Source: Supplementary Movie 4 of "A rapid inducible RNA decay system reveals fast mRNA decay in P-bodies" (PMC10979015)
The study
The authors built a system (RIDR) in which rapamycin joins a decay factor fragment (FRB-SMG7C) to an RNA-binding protein (FKBP-HaloTag-tdMCP) sitting on MS2-tagged mRNA. They use it to trigger decay of chosen mRNAs and to study what P-bodies do in RNA metabolism.

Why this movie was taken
It is the arsenite-stress condition of the live-cell experiments. Mouse embryonic fibroblasts with MS2 sites in endogenous beta-actin mRNA (ACTB-MBS) were pretreated for 30 min with 200 µM sodium arsenite, then imaged after rapamycin induction with low laser excitation. Left: eGFP-DDX6 (green), marking P-bodies. Middle: FKBP-HaloTag-tdMCP with a far-red Halo dye (magenta), reporting ACTB-MBS mRNA; the construct also carries a nuclear localisation signal, so unbound protein may add signal. Right: merge with clock (hours:minutes). Maximum projections, background-subtracted; one frame every 5 min for 2 h. Scale bar probably 5 µm (from the matching figure).

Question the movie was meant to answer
In arsenite-pretreated cells, how does the mRNA reporter signal behave over time relative to P-bodies after decay is induced?

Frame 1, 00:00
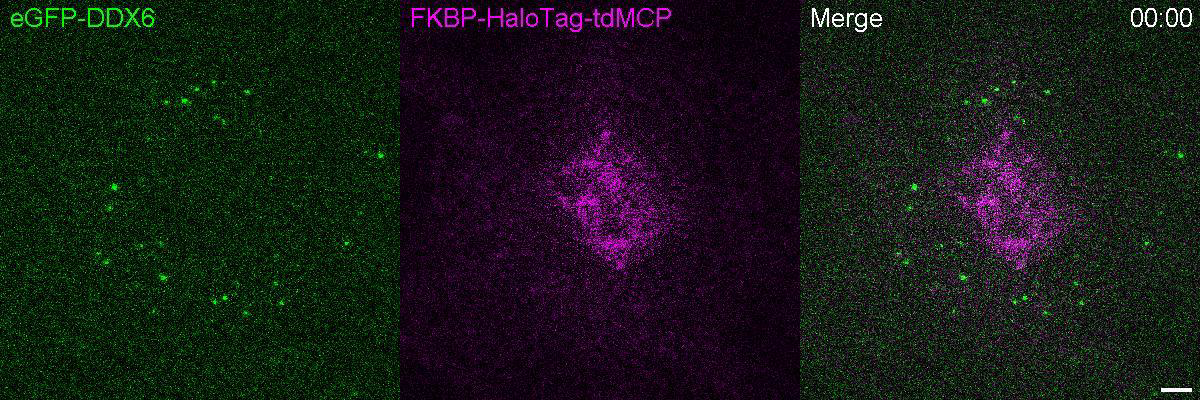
This fibroblast is set up so that rapamycin can direct one mRNA, beta-actin, to decay. The MS2 hairpins in ACTB-MBS mRNA bind FKBP-HaloTag-tdMCP, and rapamycin bridges FKBP to FRB-SMG7C. From other work, the SMG7 C-terminal region recruits the CCR4-NOT deadenylase; tail shortening then leads to decapping and 5'-3' digestion by XRN1. DDX6, a helicase linking CCR4-NOT to decapping, concentrates in P-bodies, so the test is whether targeted mRNA gathers there. Arsenite adds a complication: it typically causes eIF2α phosphorylation, stalls initiation and frees mRNAs from polysomes, which can favour P-bodies and stress granules.

At the start, the cell already has about two dozen discrete DDX6 P-bodies, scattered through the cytoplasm around a central zone that nearly lacks them. The tdMCP signal fills that zone as a mottled, irregular patch, with only weak signal beyond it. The patch is probably nucleus, perhaps with perinuclear cytoplasm: the NLS would draw unbound tdMCP there, so its brightness cannot be read as mRNA amount. No clear tdMCP focus coincides with a P-body, so mRNA accumulation there is not detectable yet, although the low laser power could hide dim single mRNAs. Without a stress-granule marker, arsenite's effect on those granules cannot be judged.

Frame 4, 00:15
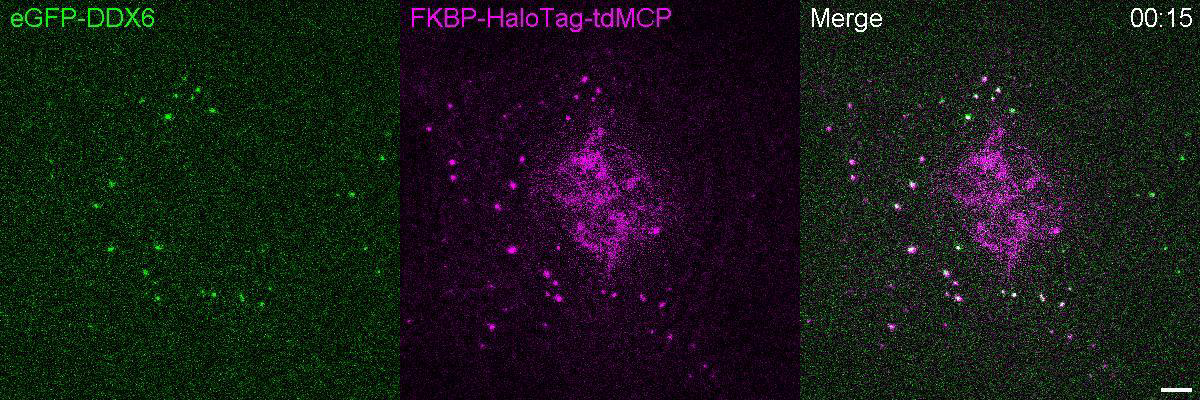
Within 15 minutes the cell has gathered the tdMCP reporter into cytoplasmic granules, many of them at P-bodies. The first few foci, at 00:05, sit mostly on DDX6 bodies near the nucleus; by 00:15 there are about 35 bright ones, and most P-bodies on the near side carry reporter. DDX6 puncta are hardly more numerous than at the start, so the first step is arrival at P-bodies that already exist. Rapamycin-recruited SMG7C probably brings ACTB-MBS complexes to the CCR4-NOT/DDX6 machinery: the study's arsenite-treated cell without rapamycin forms no comparable foci. Its unstressed cell with rapamycin forms them just as fast, so mRNA freed from ribosomes by arsenite is not needed for capture.

A second set of tdMCP foci appears farther out from 00:10 with little DDX6. They could be clusters of SMG7C-bound mRNA, P-bodies with weak DDX6 signal, or stress granules. Conversely, DDX6 bodies on the far side of the nucleus remain tdMCP-poor, for reasons not visible here.

The foci report arrival, not decay: SMG7C might also carry RNA-free tdMCP into P-bodies. The central tdMCP patch persists.

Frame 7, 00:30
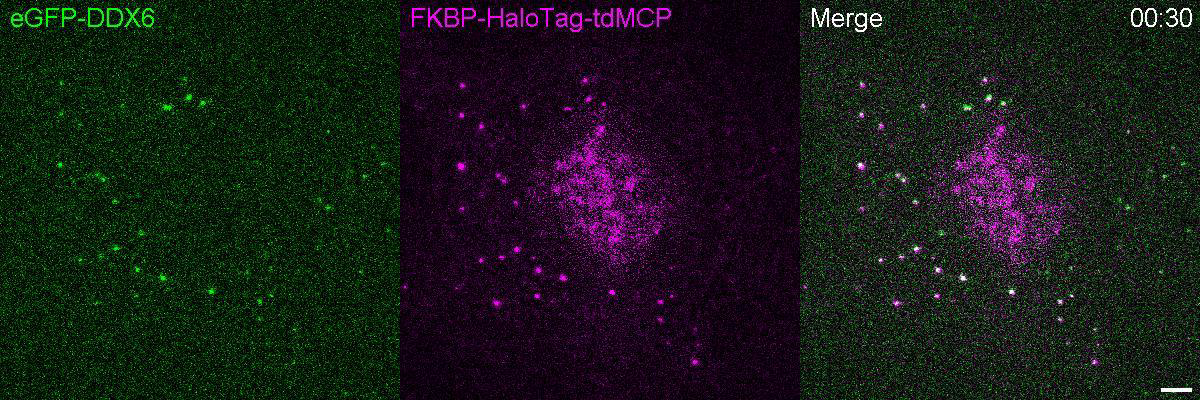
The cell now holds the tdMCP reporter near its peak and begins to assemble DDX6 around the granules that lacked it. Summed focus signal is steady from 00:15 to 00:25 and slightly lower at 00:30, so arrival may be balancing release or decay, or tdMCP and mRNA may simply be retained; focus brightness cannot separate these.

The main change is in the outer granules. Only about half carried detectable DDX6 at 00:20, but more than four in five do at 00:25 and 00:30, while their tdMCP was already bright. DDX6 bodies on this side rise from about 14 to 19. A bright peripheral tdMCP focus, for example, has a DDX6 partner from 00:20 onward. So besides joining existing P-bodies, the reporter seems to come first at these sites and DDX6 second, as expected if SMG7C and CCR4-NOT on clustered mRNA recruit it. This makes separate stress granules a less likely reading. Arsenite may add to it, since the arsenite-treated cell without rapamycin also gains DDX6 bodies with time.

Along the lower extension, several faint foci give way to fewer, one of them bright, possibly by fusion, though five-minute sampling cannot establish that. P-bodies beyond the nucleus stay tdMCP-poor.

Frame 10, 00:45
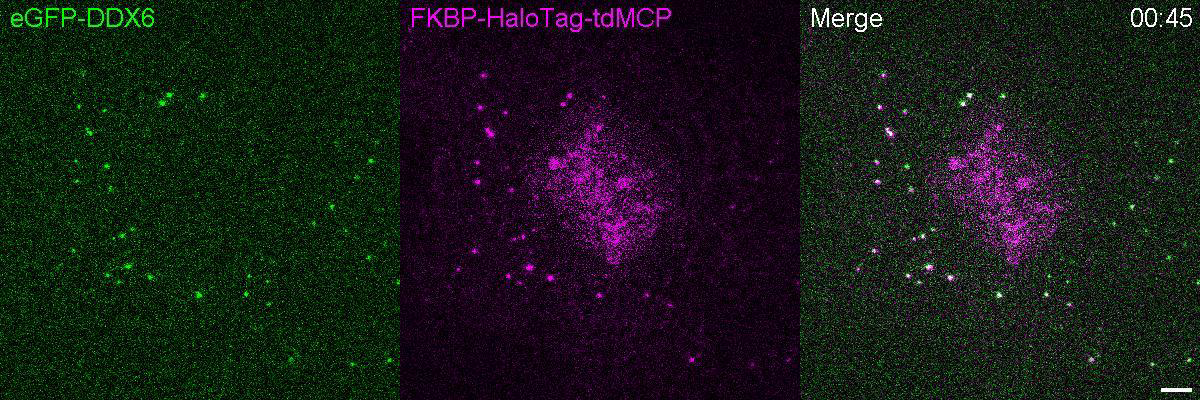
The cell still holds tdMCP reporter in P-bodies 45 minutes into the recording, with only about a tenth less summed focus signal than at 00:30. In the study's unstressed cell, also given rapamycin and low light, P-bodies have lost nearly all reporter by this time, so clearance is slower here, as expected if arsenite slows mRNA turnover, though each condition is one cell.

The granules keep changing position, but tdMCP and DDX6 remain paired, and nearly every outer granule now carries DDX6, continuing the build-up seen by 00:30. One bright outer body is elongated in both markers at 00:45; it may be two granules in contact. Granules can shift by several micrometres between frames, so it cannot be equated securely with the bright body seen earlier.

Some bodies may be losing reporter: the one below the nucleus has weaker tdMCP at 00:40 and 00:45 while its DDX6 stays the same. Decay or release of its mRNA cargo could do this, so it needs to persist. The brightest body on the far side of the nucleus carries faint tdMCP at 00:40 and 00:45, so reporter is present there too.

In the lower extension, the bright focus fades by 00:40 with another beside it, so the fusion suggested earlier is not supported. The central patch persists with shifting texture.

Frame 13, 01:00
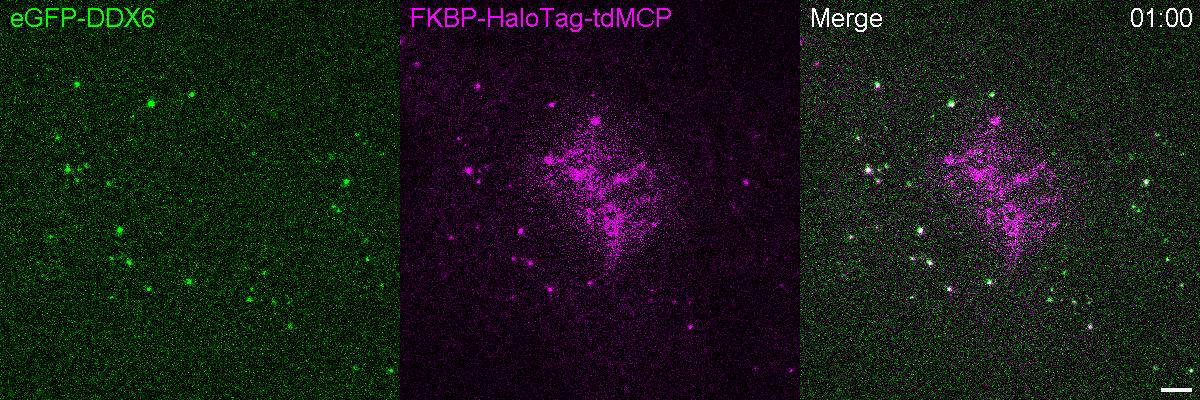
The cell is losing reporter from its granules while its P-bodies stay and probably coalesce. From 00:45 to 01:00 the bright tdMCP foci fall from about 28 to 19 and their summed signal by about a third, whereas total DDX6 in bodies does not change. Merging alone would reduce the count but not remove that much signal, so release or decay of captured mRNA probably contributes. Bleaching is an unlikely main cause, because nuclear tdMCP does not dim.

Fusion has its best support beside the upper nucleus. Two touching DDX6 bodies at 00:45, each with tdMCP, are replaced from 00:50 by one brighter body whose DDX6 signal roughly equals their sum. An elongated outer body likewise becomes compact and keeps both markers. This is expected of liquid-like condensates, though overlap in depth could mimic it.

The body below the nucleus recovers some tdMCP at 00:50, but by 01:00 holds about a third less than at 00:30 with similar DDX6, so partial cargo loss remains possible there. Across the nucleus, the brightest body carries clearer tdMCP. Beyond the outermost granules, tdMCP foci without DDX6 appear from 00:50, perhaps in a neighbouring cell lacking eGFP-DDX6. A tdMCP spot at the upper end of the central patch, present from the start, still varies in brightness without a DDX6 partner; an ACTB transcription site is possible but untested.

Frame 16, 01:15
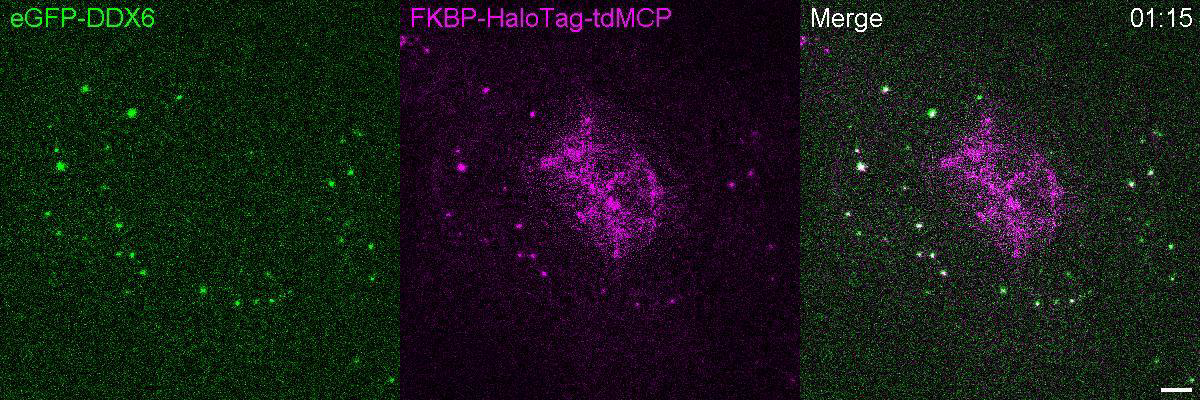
Reporter loss slows between 01:00 and 01:15, and about eighteen bright tdMCP foci remain, while the peripheral P-bodies appear to keep coalescing. The outer body has small DDX6 neighbours at 01:00, is elongated at 01:05, and is a compact, bright body with strong tdMCP at 01:10 and 01:15. Its DDX6 signal rises by about half, and its tdMCP by less. Fusion with those neighbours fits best, though one small granule remains nearby and five-minute sampling leaves the partners uncertain.

Reporter loading differs between bodies. The large one beside the upper nucleus stays DDX6-rich with more modest tdMCP. The one below the nucleus loses about half of its tdMCP between 01:00 and 01:15 and does not regain it, while its DDX6 is unchanged; the small body near the upper nucleus also becomes tdMCP-poor. Cargo can thus leave, by decay or release, without the P-body dissolving. Across the nucleus the opposite happens: two bodies carry clear tdMCP at 01:15, so some reporter reaches or is gathered on that side.

The tdMCP spot at the upper end of the central patch loses its compact form after 01:00, weakening the transcription-site idea. The patch becomes more net-like, with a dim, rounded gap that could be an excluded nucleolus, but this is unproven.

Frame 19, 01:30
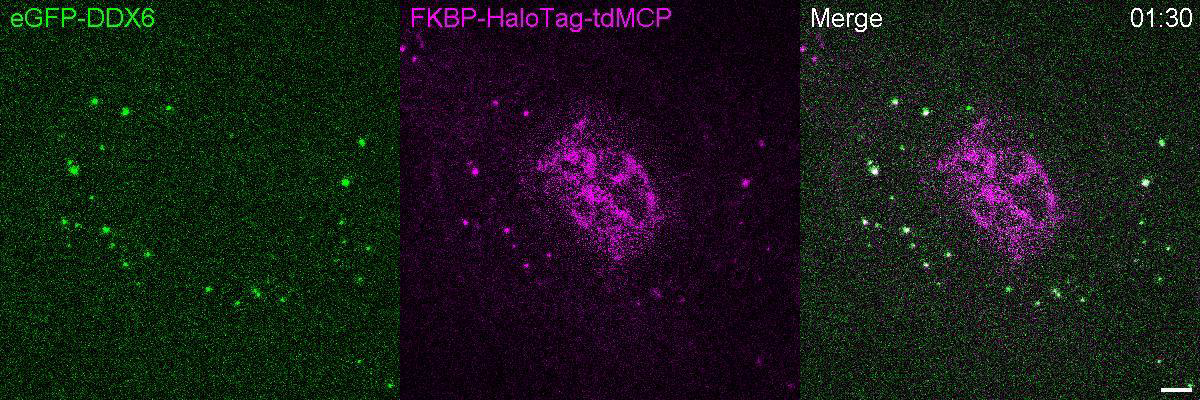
The cell still keeps the reporter in its P-bodies at 90 minutes, and the side across the nucleus now clearly takes part. The P-bodies there stay small and shift between close neighbours until 01:25; at 01:30 one is much brighter in both DDX6 and tdMCP. Fusion could concentrate cargo this way, but one frame cannot exclude overlap. Its strong tdMCP further weakens the idea of a neighbouring cell with little reporter.

Contact does not always end in fusion: two bodies on the near side almost touch at 01:25, then lie apart at 01:30, and the large peripheral body still has a small neighbour.

Composition also varies. The body beside the upper nucleus loses DDX6 intensity after 01:15 while keeping tdMCP, so the two need not change together. The one below the nucleus remains DDX6-positive but tdMCP-poor, now for about 25 minutes, making local decay or release more plausible there.

The central patch shows several rounded gaps and a curved edge by 01:30, supporting a nucleus, with nucleoli probably excluding tdMCP.

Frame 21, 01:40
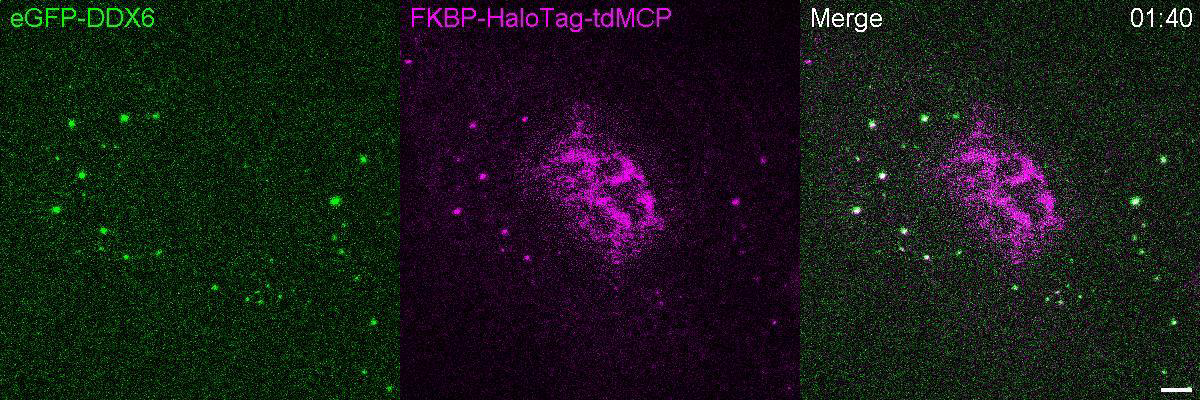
The cell keeps a remaining fraction of the reporter in its P-bodies at 100 minutes. Summed focus signal roughly halved between 00:30 and 01:15 but has fallen little since, so the response is partial loss followed by slow turnover or retention. Across the nucleus, the body that brightened at 01:30 keeps strong DDX6 and clear tdMCP through 01:40 while moving toward the nucleus. That persistence makes a chance overlap less likely and supports fusion or growth.

On the near side, one outer body becomes brighter in both markers by 01:35 and stays so at 01:40. It probably takes up nearby small granules, although the large body beside it also moves, so identities are not certain. The two lie about 5 µm apart at 01:35 and farther apart at 01:40 without merging.

Cargo stays uneven. The body below the nucleus remains DDX6-positive and tdMCP-poor, as does a small one near the upper nucleus, showing that DDX6 can stay condensed with little detectable reporter. The larger body nearby is again DDX6-rich, so its earlier dimming was not a lasting loss.

Inside the nucleus, tdMCP thickens from 01:35 into brighter clumps around the rounded gaps, especially along the edge facing the far side, and mean nuclear signal is slightly higher. The gaps still fit nucleoli.

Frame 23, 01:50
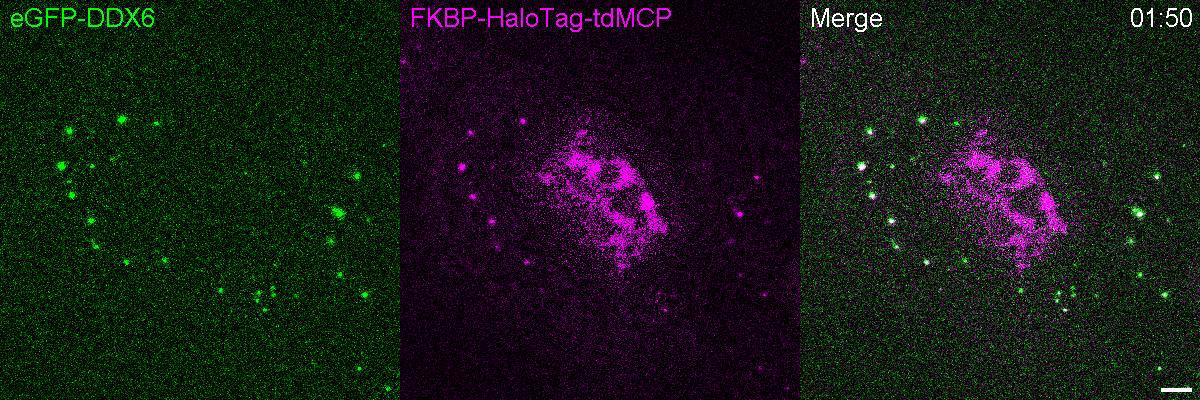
The cell still retains reporter in its P-bodies at 110 minutes, and contact between bodies does not immediately even out their contents. Across the nucleus, the bright DDX6 body is single at 01:45, with a smaller granule and an elongated body nearby. By 01:50 it is two-lobed: both lobes contain DDX6, but tdMCP is concentrated in one. This may be a tdMCP-rich body docking with a tdMCP-poor one, perhaps the granule, before mixing; overlap in depth is also possible. The elongated neighbour becomes rounder but keeps little tdMCP.

Below the nucleus, small P-bodies bunch together at 01:45 and are distinct again at 01:50, so crowding there does not lead to lasting fusion. On the near side, outer bodies shift by up to a few micrometres and still carry both markers, while the body below the nucleus and the small one near its upper end remain tdMCP-poor.

Rounded nuclear gaps persist, still fitting nucleoli.

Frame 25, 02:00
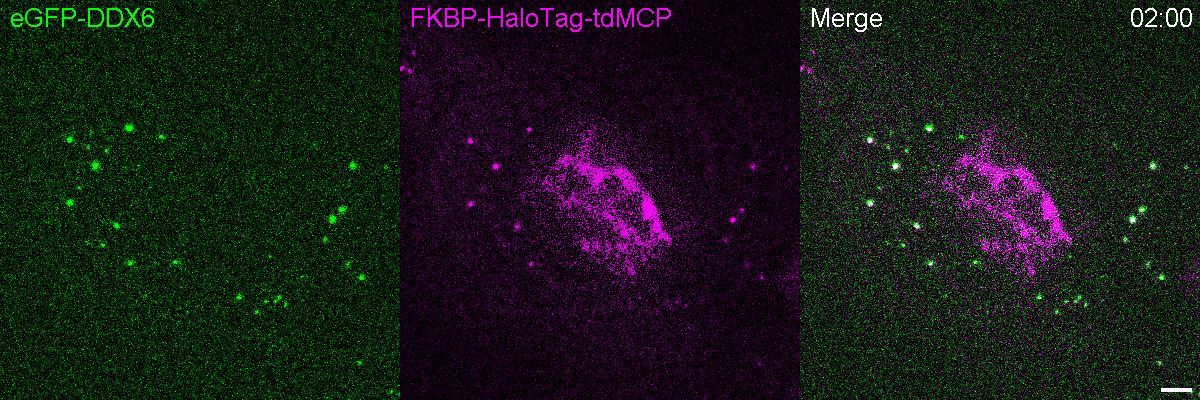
At two hours the cell still retains reporter in some P-bodies, but only about a dozen bright tdMCP foci remain of roughly 40 at the peak, with about a third of their summed signal. The loss is large but incomplete. In the study's unstressed cell with rapamycin, P-bodies were already nearly free of reporter by 00:45, so slower or blocked clearance under arsenite is plausible; retention alone cannot say which step is slowed.

On the near side, one large body carries both markers about 5 µm toward the nucleus in 10 minutes, and another probably moves nearly 4 µm in the last five, while neighbours shift by about 1 µm. This points to local movement, perhaps along microtubules, rather than drift of the whole cell. The body beside the upper nucleus keeps its DDX6 as its tdMCP weakens, possibly through decay or release, but earlier dips recovered.

Across the nucleus, the two-lobed body looks single at 01:55, yet two bodies lie side by side at 02:00, one richer in tdMCP. The docking seen at 01:50 therefore gives no clear evidence of lasting fusion.

Beyond the outermost near-side granules, tdMCP foci without detectable DDX6 persist, as they have since 00:50, perhaps in a neighbouring cell lacking eGFP-DDX6. The nuclear tdMCP concentrates along the edge facing the far side, with gaps persisting.

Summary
In this fibroblast, tdMCP labels ACTB-MBS mRNA, and rapamycin joins it to SMG7C; from other work, SMG7 recruits CCR4-NOT (PMC8233366). DDX6 P-bodies are present at 00:00, but tdMCP is mostly in a central patch, probably the nucleus. Cytoplasmic tdMCP foci appear at 00:05 and peak at 00:15 to 00:25, with about 40 bright ones. Near the nucleus the reporter joins existing P-bodies. Farther out, tdMCP granules form first with little DDX6 and gain it over the next 15 to 30 minutes.

Reporter then declines: summed focus signal roughly halves between 00:30 and 01:15, then falls slowly, leaving about a dozen bright foci and a third of the peak signal at 02:00. Total DDX6 in bodies rises until about 00:50 and then holds. P-bodies move, touch and probably sometimes fuse, and the largest grow. Loss is clearest below the nucleus, where DDX6 bodies persist with little tdMCP, while tdMCP across the nucleus increases. Nuclear tdMCP brightens and concentrates along one edge, around rounded gaps.

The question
Reporter gathers at P-bodies within 10 to 15 minutes, declines partly from about 00:30, and remains in some P-bodies, especially large ones, at 02:00. DDX6 persists where reporter is lost, so P-bodies do not simply dissolve along with their cargo.

The study's other movies put this in context. With arsenite but no rapamycin, no comparable foci form in three hours, so gathering depends on rapamycin. With rapamycin, low light and no arsenite, foci form as fast but P-bodies are nearly free of reporter by 00:45. Arsenite therefore seems to leave recruitment intact and to slow or limit clearance. Strong excitation without arsenite also leaves reporter in P-bodies at 02:00, so other stresses may do the same.

The movie cannot show that mRNA decays. Lost foci could reflect decay, release or fusion; bleaching is an unlikely main cause, since nuclear tdMCP does not dim. Retained tdMCP could be bound to intact mRNA, protected fragments or no RNA. Each condition compared here is one field with its own display settings.

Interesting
1. Two routes to a reporter-bearing P-body: joining an existing one, or gathering mRNA first and DDX6 later (outer granules, 00:10 versus 00:45). SMG7C and CCR4-NOT on clustered mRNA may seed P-bodies. Confidence is moderate, since arsenite alone also raises the number of DDX6 bodies. Test with SMG7C mutants that cannot bind CCR4-NOT, and a stress-granule marker.

2. Cargo is lost from some P-bodies but not others: those below the nucleus become tdMCP-poor while large ones stay loaded (00:30 versus 02:00). Small bodies may empty faster, or large ones may collect cargo by fusion. The largest DDX6 bodies nearly double in area by 01:45, but show no such growth in the unstressed cell. Confidence is moderate. Test by tracking both markers at shorter intervals, with FISH probes for the coding region and the MS2 repeats.

3. Nuclear tdMCP rises by about a fifth and reorganises along one edge. It also rises and becomes patchy in the unstressed rapamycin cell, but not with arsenite alone, so arsenite is not the likely cause. NLS-bearing tdMCP released from mRNA may return to the nucleus. The change is clear; its meaning is a guess. Test with DNA, lamin and nucleolar markers, and an NLS-free tdMCP.

